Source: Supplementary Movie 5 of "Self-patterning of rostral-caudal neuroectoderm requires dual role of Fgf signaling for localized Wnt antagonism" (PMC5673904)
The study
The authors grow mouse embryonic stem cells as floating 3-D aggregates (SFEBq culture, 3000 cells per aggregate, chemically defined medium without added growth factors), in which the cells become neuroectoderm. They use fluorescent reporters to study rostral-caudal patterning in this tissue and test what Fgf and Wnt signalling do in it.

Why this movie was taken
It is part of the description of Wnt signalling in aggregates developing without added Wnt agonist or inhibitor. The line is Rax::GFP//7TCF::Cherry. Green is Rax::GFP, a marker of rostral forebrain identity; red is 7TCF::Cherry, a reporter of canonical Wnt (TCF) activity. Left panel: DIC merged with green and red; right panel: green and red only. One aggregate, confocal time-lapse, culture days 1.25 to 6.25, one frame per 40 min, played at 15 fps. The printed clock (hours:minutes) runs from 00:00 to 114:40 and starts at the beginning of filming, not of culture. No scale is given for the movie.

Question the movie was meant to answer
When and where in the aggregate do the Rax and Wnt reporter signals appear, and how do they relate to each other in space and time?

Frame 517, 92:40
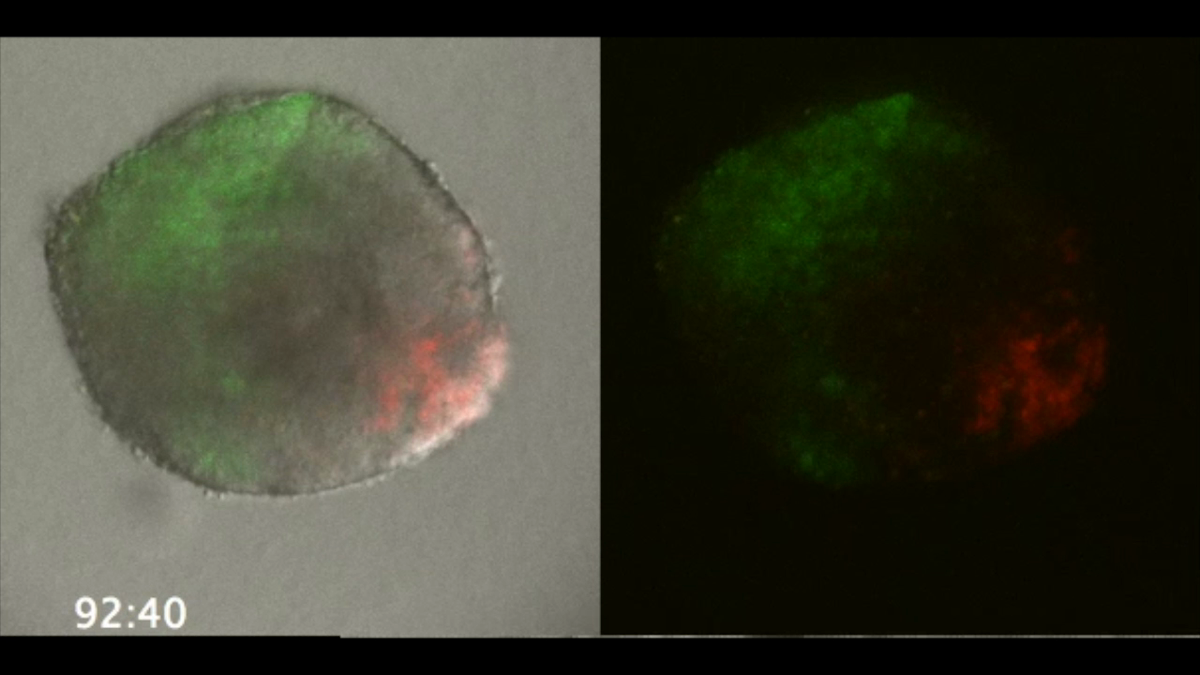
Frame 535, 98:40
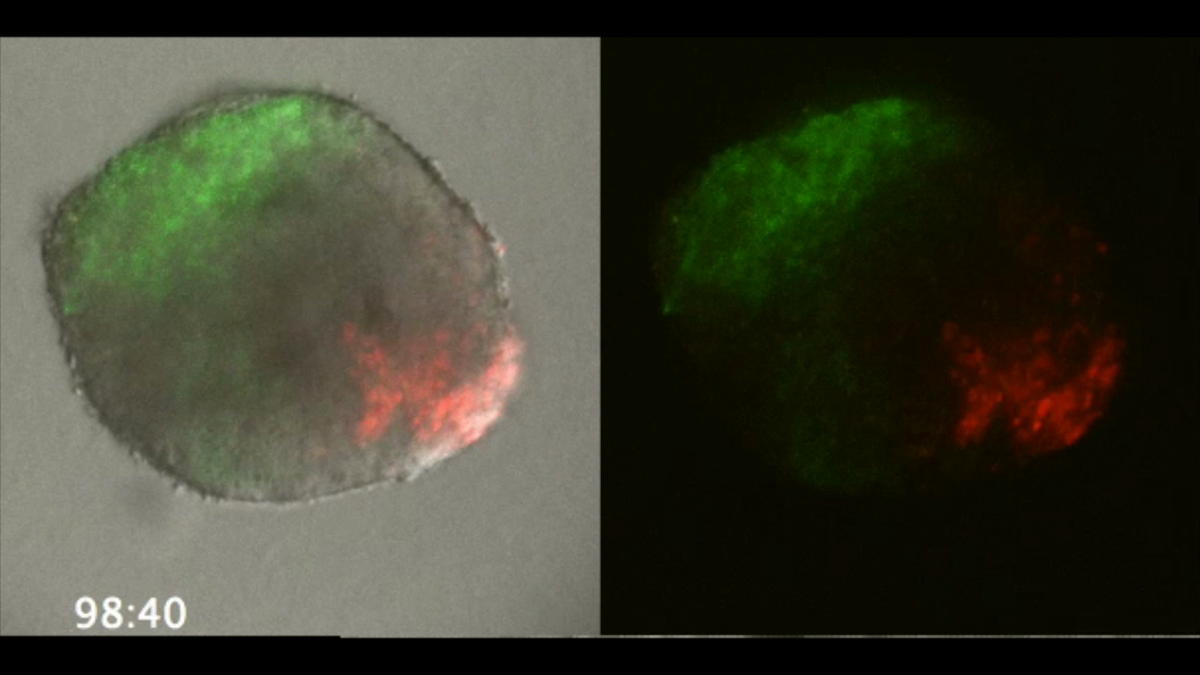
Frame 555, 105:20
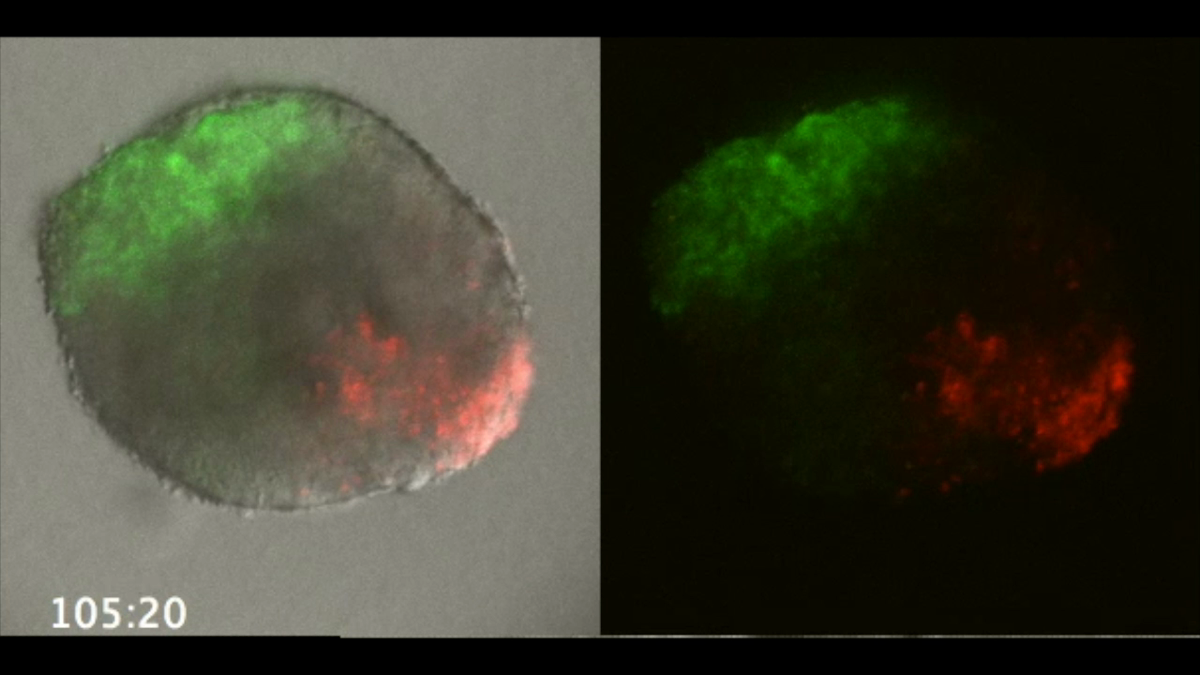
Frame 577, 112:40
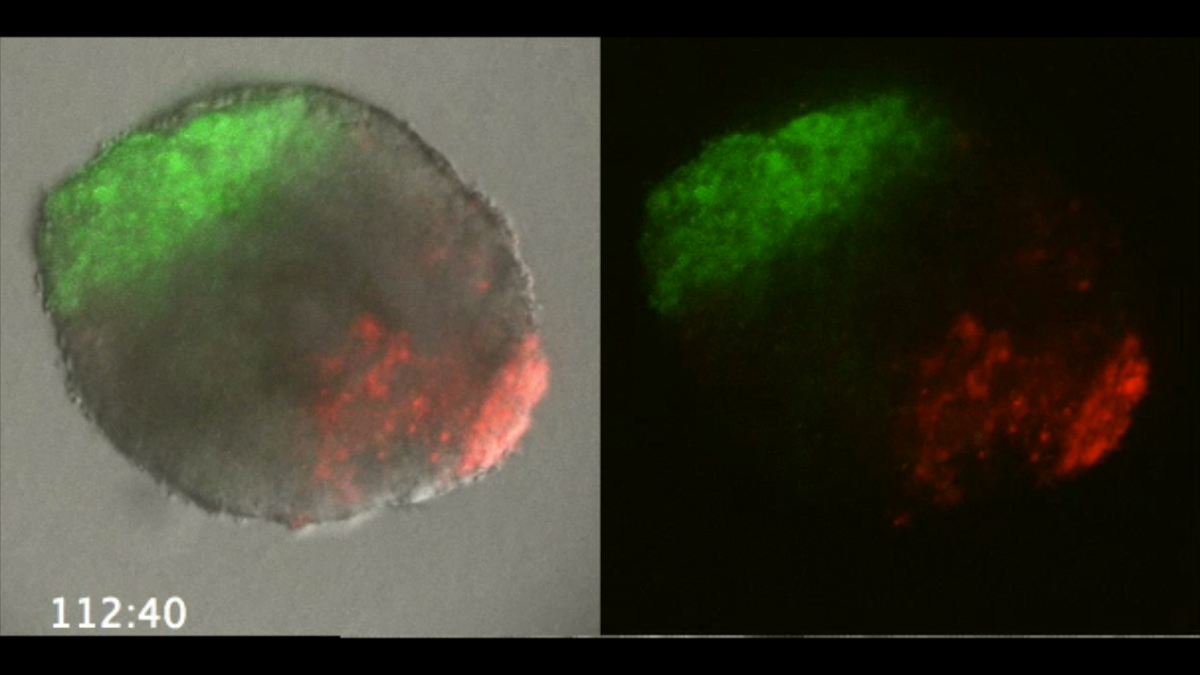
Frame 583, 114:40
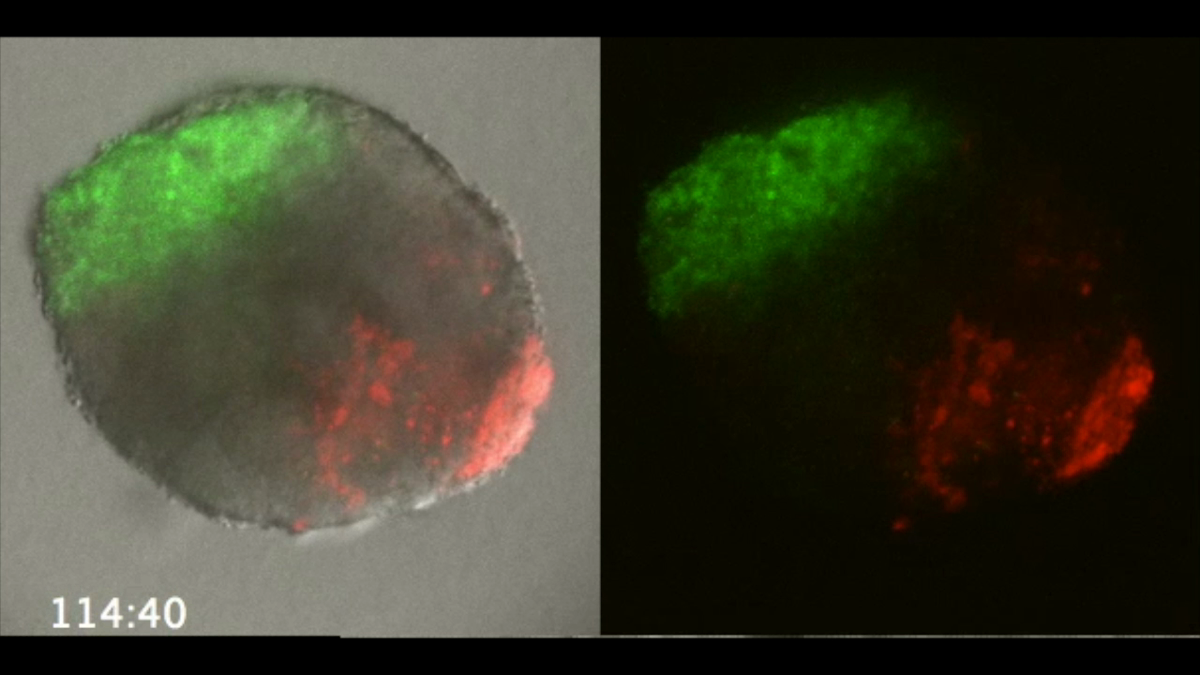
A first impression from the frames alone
7TCF::Cherry cells separate into a cohesive marginal band and a changing inner network. Seen: at 92:40 the Cherry cells form one patch with gaps. From about 98 h an inner limb spreads toward the core and breaks into clusters and spots, while the marginal band stays bright and gains a clean, nearly straight inner edge with weaker tissue behind it. The inner pattern is redrawn over hours. Established: slow reporter turnover alone should not redraw a pattern that fast. Inference: cells are rearranging and two Wnt-responsive states are sorting, perhaps epithelial and mesenchymal (neural crest-like or mesoderm-like). Rival: the inner strand is the second wall of a folded or hollow epithelium seen edge-on, so both groups would be one tissue. Shifts in depth remain possible.

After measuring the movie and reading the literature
Wnt-active cells: steady rim, shifting interior
In the one mouse stem-cell aggregate that could be examined, Wnt-active cells start as one patch and become a tight outer rim that moves outward together plus an inner scatter whose pattern changes within two hours, but whether two cell types are sorting was not tested.

The tests that would settle the first reader's interpretation, 3-D tracking of nuclei, a depth series and marker staining of this aggregate, cannot be run on the movie. The observation stands in 1 of 1 aggregate; its cause is untested.

The Wnt reporter lights up late, in one patch opposite Rax. At 92.7 h almost all Cherry lies within 100 px of the caudal edge. By 114.7 h a third lies deeper, just over half is in the outer 55 px, and the zone between has dropped from 0.46 to 0.11 of the signal. There is no splice, stall or saturation.

The two parts behave differently. The band moves outward as a sheet: its texture matches from image to image at r 0.96 and, after best shift, still correlates at 0.86 after two hours. The inner pattern falls to 0.44. A dim early band and an artificially degraded late band remain easy to follow, so weak signal alone does not explain it. Movement within the plane cannot be told from cells crossing it.

Sorting is not shown. The brightness-defined outer edge advances 68 px, of which tracking accounts for about 47, while the inner strand drifts about 11 px the same way. Mean inner motion toward the core is near zero overall; a small inward value at 96-101 h reverses at longer lag. The simplest account is outward growth of the rim, with the reporter also switching on deeper inside.

Of two other movies measured, one agrees and one does not. In Movie 1, interior Rax signal is less stable than peripheral, though of lower contrast, so the trait may be general to interior cells. In CHIR-treated Movie 4 the outer ring is no steadier than the tissue inside it; its fast brightening confounds that result.

Printed sections from sister aggregates fit two positions: caudal reporter cells are elongated at the surface and rounded or clumped inside (Fig. 5f; Supplementary Fig. 5I). Some border a cavity, and Irx3+ tissue can form a vesicle, so a second epithelial wall probably contributes in places and could be the main source. Nothing here tests neural crest or mesoderm.

The source paper prints the split without comment in the passages I read: its kymograph has an outer track and weaker inner streaks, and the text gives only where and when Cherry appears. The nearest independent paper opened, PMC9033300, describes cohesive islands separating in gastruloids of another fate. What is left as new is modest: a measured difference in pattern stability between rim and interior, in one aggregate.

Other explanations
1. Second wall of a folded or hollow epithelium (about 25% as main source; a part is likely). For: Irx3+ caudal tissue can form a vesicle (Fig. 5g); some Cherry cells border a cavity (Supplementary Fig. 5I). Against: inner correlation 0.44 at 2 h against 0.86 in the band; scattered inner cells in Fig. 5f. A buckling wall crossing the plane is not excluded.
2. Active sorting of two Wnt-responsive states, epithelial against crest-like or mesoderm-like (about 8%). For: separation in time, sharp band edge, brief inward value at 96-101 h. Against: no sustained inward motion; interior lability also in Rax cells. The paper found no obvious Sox2/Brachyury double-positive cells even with CHIR; that concerns neuromesoderm and does not test crest or mesoderm here.
3. Mainly optical: focus, scattering or depth change (about 12%). For: one plane or unstated projection, deeper tissue. Against: a shift of the whole plane should disturb the band, which keeps r 0.96; brightness and blur controls do not reproduce it. Local passage through the plane is not excluded.

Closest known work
PMC5673904 (opened; source, nearest): same movie; Fig. 5a,b show the split, Fig. 5f and Supplementary Fig. 5I show both positions. Left as new: the measured difference in pattern stability between rim and interior, in one aggregate.
PMC9033300 (opened, passages; nearest independent): mouse gastruloids in Activin/FGF with Chiron; E-cadherin islands separate from T-Bra cells and flow to the tip. Same: live separation of a cohesive group from other cells in a Wnt-active mouse aggregate. Different: primitive-streak and endoderm fates, added agonist, islands form inside and flow to the tip; authors say it is not simple differential-adhesion sorting.
PMC12390842 (opened, passages): live human brain organoids; WNT/WLS and matrix alter region and crest content. Different: human, slower, no rim/interior split of a Wnt reporter in the passages read.
PMC13160121 (abstract opening only): optogenetic WNT-activated human cells segregate into a hemisphere; induced mosaic, mesendoderm.
PMC11607688 (abstract opening only): early polarisation in mouse gastruloids; different tissue.

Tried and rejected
Splice, saturation, stalled frames: absent. Low signal or blur as cause of inner turnover: not reproduced in the degraded band. Sustained migration from band to core: not found. First mass-fraction measure was swamped by unmasked background and discarded, with its few-box flow values. Rax correlation at 0.7 and 1.3 h (0.65, 0.61) is below that at 2 h (0.82), suggesting the three-image compression rhythm; short-lag Rax correlations not relied on. Faint lower-left green control too weak (contrast 3.0), though its residual 3.2 px was also high. A general rule that rims are steadier: contradicted by Movie 4. Searches 24, 30, 31, 32, 35 found no report of this split among the results returned.

